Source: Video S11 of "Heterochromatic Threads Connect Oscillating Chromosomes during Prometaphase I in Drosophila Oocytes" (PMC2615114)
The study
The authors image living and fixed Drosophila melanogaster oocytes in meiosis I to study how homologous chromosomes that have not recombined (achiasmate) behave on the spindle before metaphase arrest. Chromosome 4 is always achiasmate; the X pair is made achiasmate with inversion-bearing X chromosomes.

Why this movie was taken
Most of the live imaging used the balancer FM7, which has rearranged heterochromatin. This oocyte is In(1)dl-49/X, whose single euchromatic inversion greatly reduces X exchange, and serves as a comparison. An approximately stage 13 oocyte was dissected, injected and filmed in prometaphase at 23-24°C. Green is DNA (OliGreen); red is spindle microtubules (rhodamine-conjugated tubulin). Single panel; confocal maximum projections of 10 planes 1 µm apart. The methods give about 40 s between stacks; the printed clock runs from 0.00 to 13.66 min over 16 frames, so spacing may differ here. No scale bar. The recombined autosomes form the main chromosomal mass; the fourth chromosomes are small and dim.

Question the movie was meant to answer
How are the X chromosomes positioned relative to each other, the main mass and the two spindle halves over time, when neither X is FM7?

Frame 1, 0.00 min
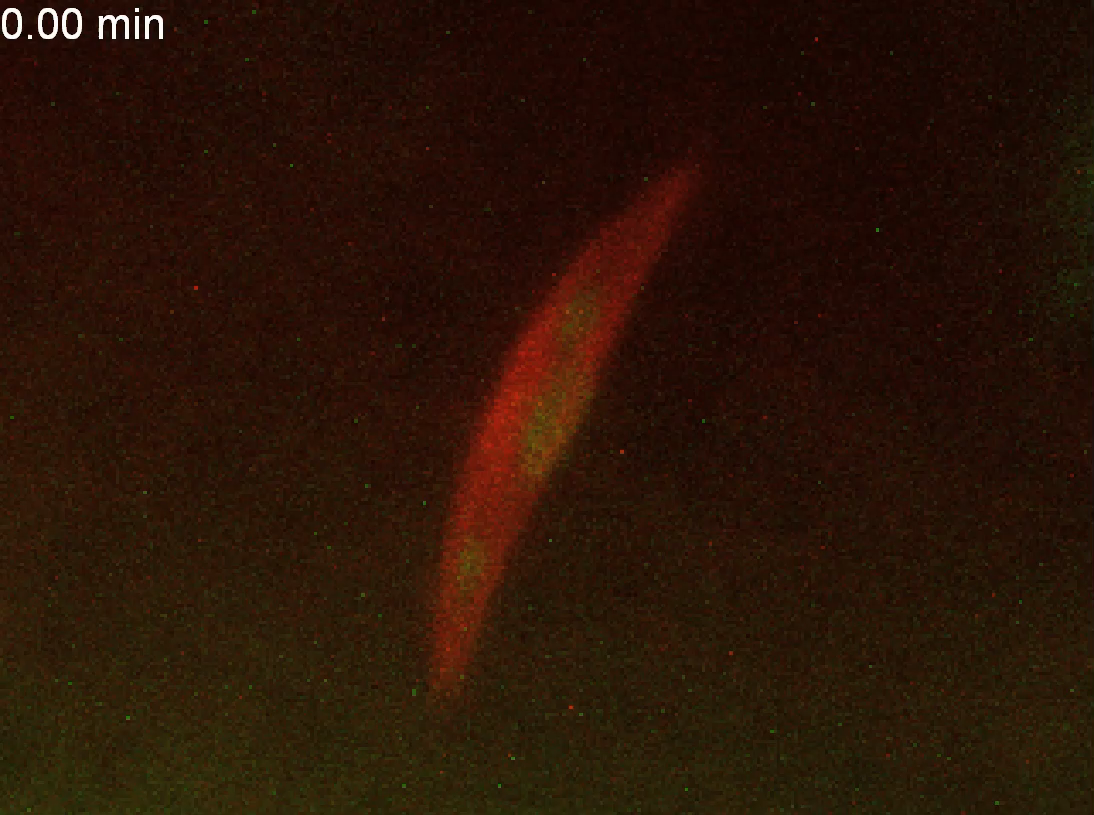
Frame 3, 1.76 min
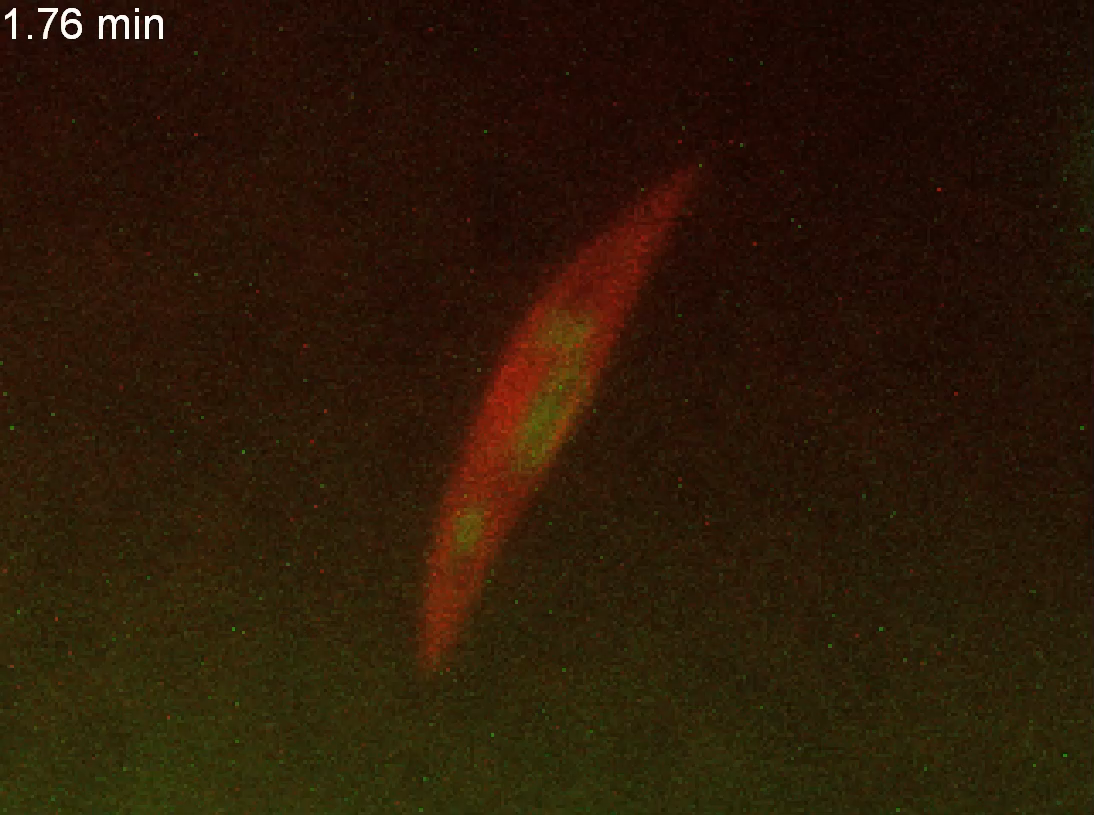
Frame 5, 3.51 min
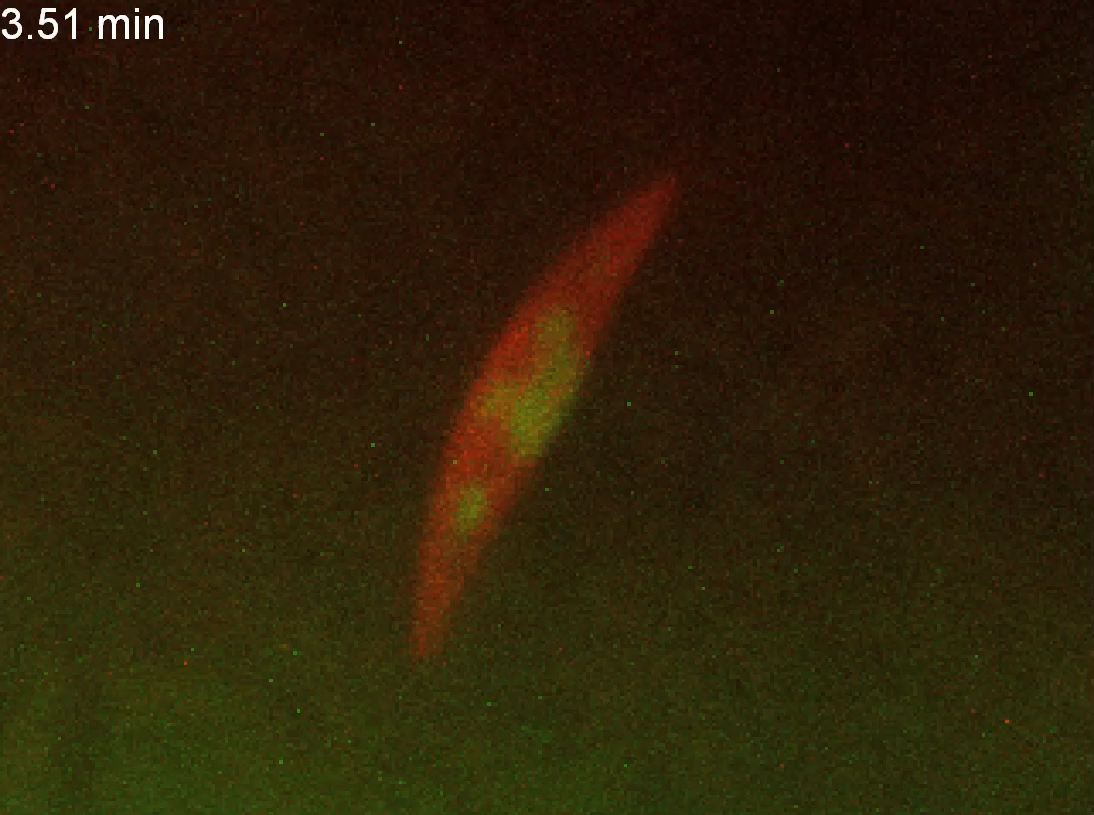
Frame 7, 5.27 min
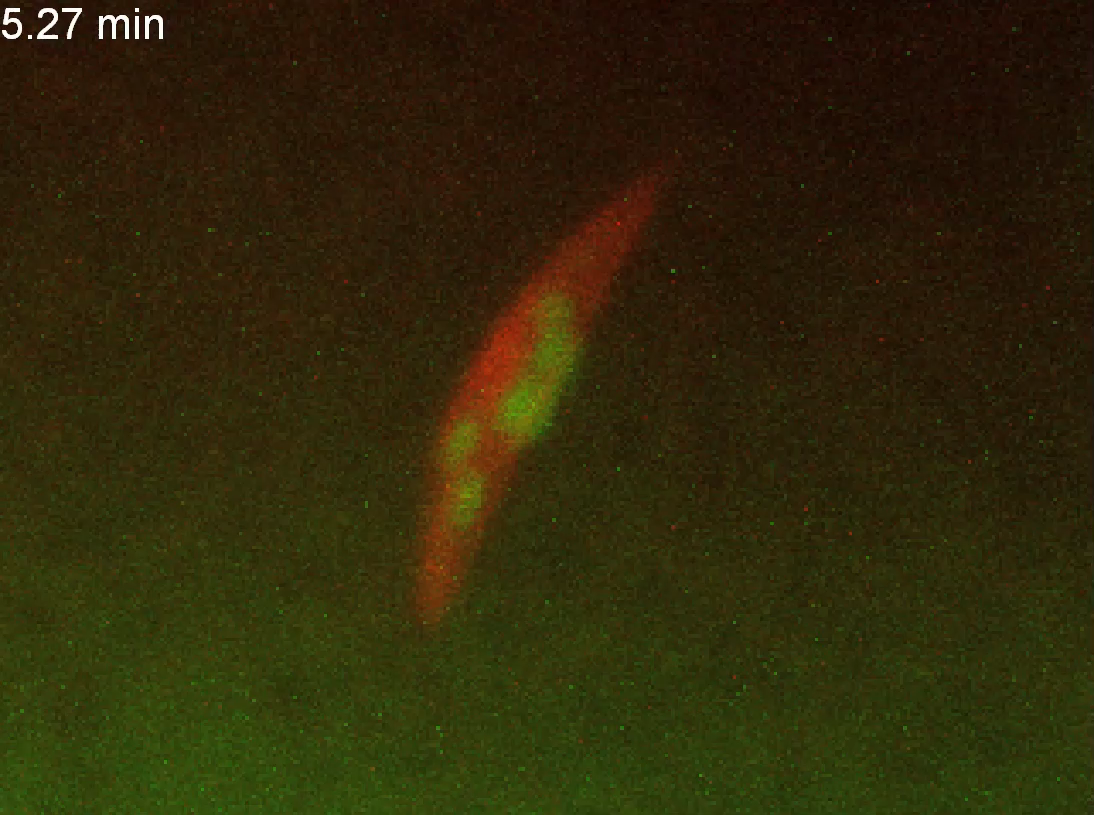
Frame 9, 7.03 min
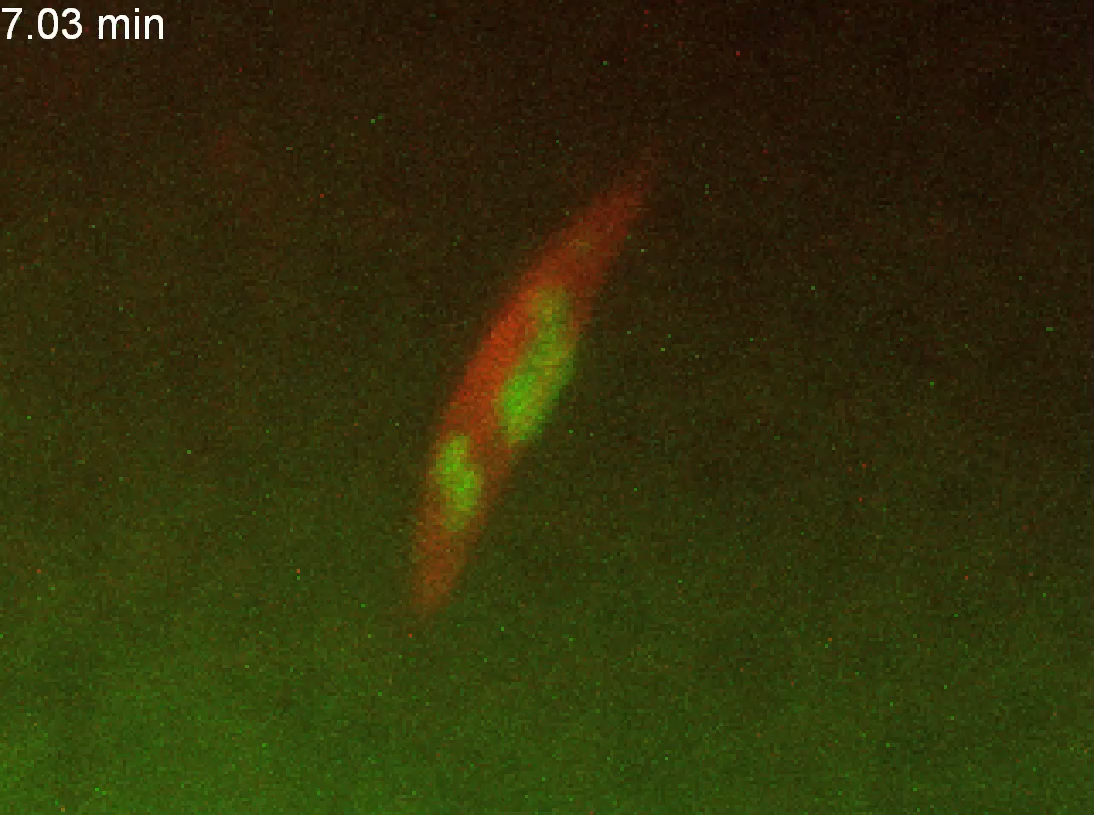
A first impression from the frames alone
A probable non-FM7 X chromosome crosses the midzone and joins its homolog's spindle half. Seen: a DNA bulge on the outer side of the autosomal mass shifts along the outer edge step by step. It forks from the mass at frames 5-6 and is a free body beside the outlying X at frame 7, matching it in size and signal. Established: achiasmate chromosomes lack a chiasma to balance poleward pull, and they move dynamically in prometaphase. Inference: this is an X changing spindle halves, so the crossing does not need FM7's rearranged heterochromatin. It ends with both Xs in one half, the reverse of what segregation needs. The sustained one-way travel suggests directed transport rather than jitter.

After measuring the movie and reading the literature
An unrecombined X chromosome rejoins its partner
In one fly egg cell, a chromosome of about the size expected for an X slides along the side of the main chromosome cluster into the other half of the spindle and docks against its partner, as the source paper itself says of this movie.

Chromosomes that have not recombined have no chiasma tying them to their partner, so in the fly oocyte they wander on the spindle before arrest. This movie asks whether an X can change spindle halves when neither X is the rearranged balancer FM7. In 1 of 1 such oocyte, one crossing is seen.

What could not be tested comes first: there is no X or centromere label, only a projection is available, and the force is unknown.

The first reader saw the event correctly. In spindle coordinates a DNA body bulges from the outer flank of the autosomes in frames 3-4, reaches the midpoint at frame 5, lies beyond it at frame 6 and is free beside the outlying X at frame 7; the two merge by frame 10. It moves the same way in 6 of 6 intervals, whatever the reference. It matches the resident in DNA share and brightness in frames 5-8, and the share beyond the midzone steps from about 0.12 to 0.28, as a second segmentation confirms. The axis is steady and the gain change comes later.

Some measurements cut the other way. In frames 1-2 the body cannot be told from a far-end knob that persists. The far-end DNA share falls as the body leaves but partly recovers later. A third segmentation puts the final pair at up to 0.40, above the 0.24 expected for two Xs, so absolute content does not prove identity. Apparent slowing at docking is inconsistent when measured against the resident.

The behaviour repeats in 2 of 3 other oocytes that can show it: S7 and S10, a nod mutant. S8 shows the reverse. The X/X movie shows no separate body in 15 late frames, but covers early stages. S12 is this same oocyte.

The source paper says exactly this: the top X in Video S11 crosses the midzone and associates with its homolog, so crossing is not particular to FM7. It counts crossing in 3/19 FM7/X oocytes, shows the same flank path in Figure 4 and draws crossing into its model. No figure shows the dl-49/X oocyte.

The existence claim holds for one oocyte and gives no rate. Directed transport is untested, and 'the reverse of what segregation needs' applies only to that moment, since filming ends before anaphase. Verdict: real, read correctly, already reported.

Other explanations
1. Rotation uncovers a body always in the second half: about 4%. For: projection; spindle shortens. Against: seen at successive positions on both sides of the midpoint, axis steady at 116-118 degrees in frames 2-9. Roll about the long axis cannot be excluded without the stack, but would not by itself carry a body along the axis.
2. Autosome or part of one: about 3%. For: no label; higher late DNA shares under one method; the authors report autosomes slipping relative to each other. Against: equal to the resident and docks with it.
3. Fourth chromosome: under 1%. Far too bright; a dimmer dot near the far pole in frames 9-16 is a better candidate.
4. Gain, bleaching or splice: under 1%. The gain change follows the event and shares are normalised within each frame.

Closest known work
PMC2615114 (source, opened): same oocyte, same event, same conclusion. Left over: only the frame-by-frame track and DNA shares.
PMC2631148 (perspective, passages opened): summarises same-side homologs and threads; no new oocytes.
PMC4207608 (Top2, passages opened): cites dynamic achiasmate movement as known; no dl-49 crossing in the passages read.
PMC4321026 (seen in search only, not opened): compound chromosomes, different genotypes.

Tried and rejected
- S12 as a repeat: same oocyte.
- Near-constant speed then slowing: dropped as a claim, depends on the reference.
- Absolute DNA share as proof of X identity: downgraded, method-dependent.
- Far-end loss of one X's worth of DNA as proof of origin: downgraded, it partly reverses.
- Frame 12 in a check: mask hole.
- S8 at high gain: uninformative; replaced by a check.

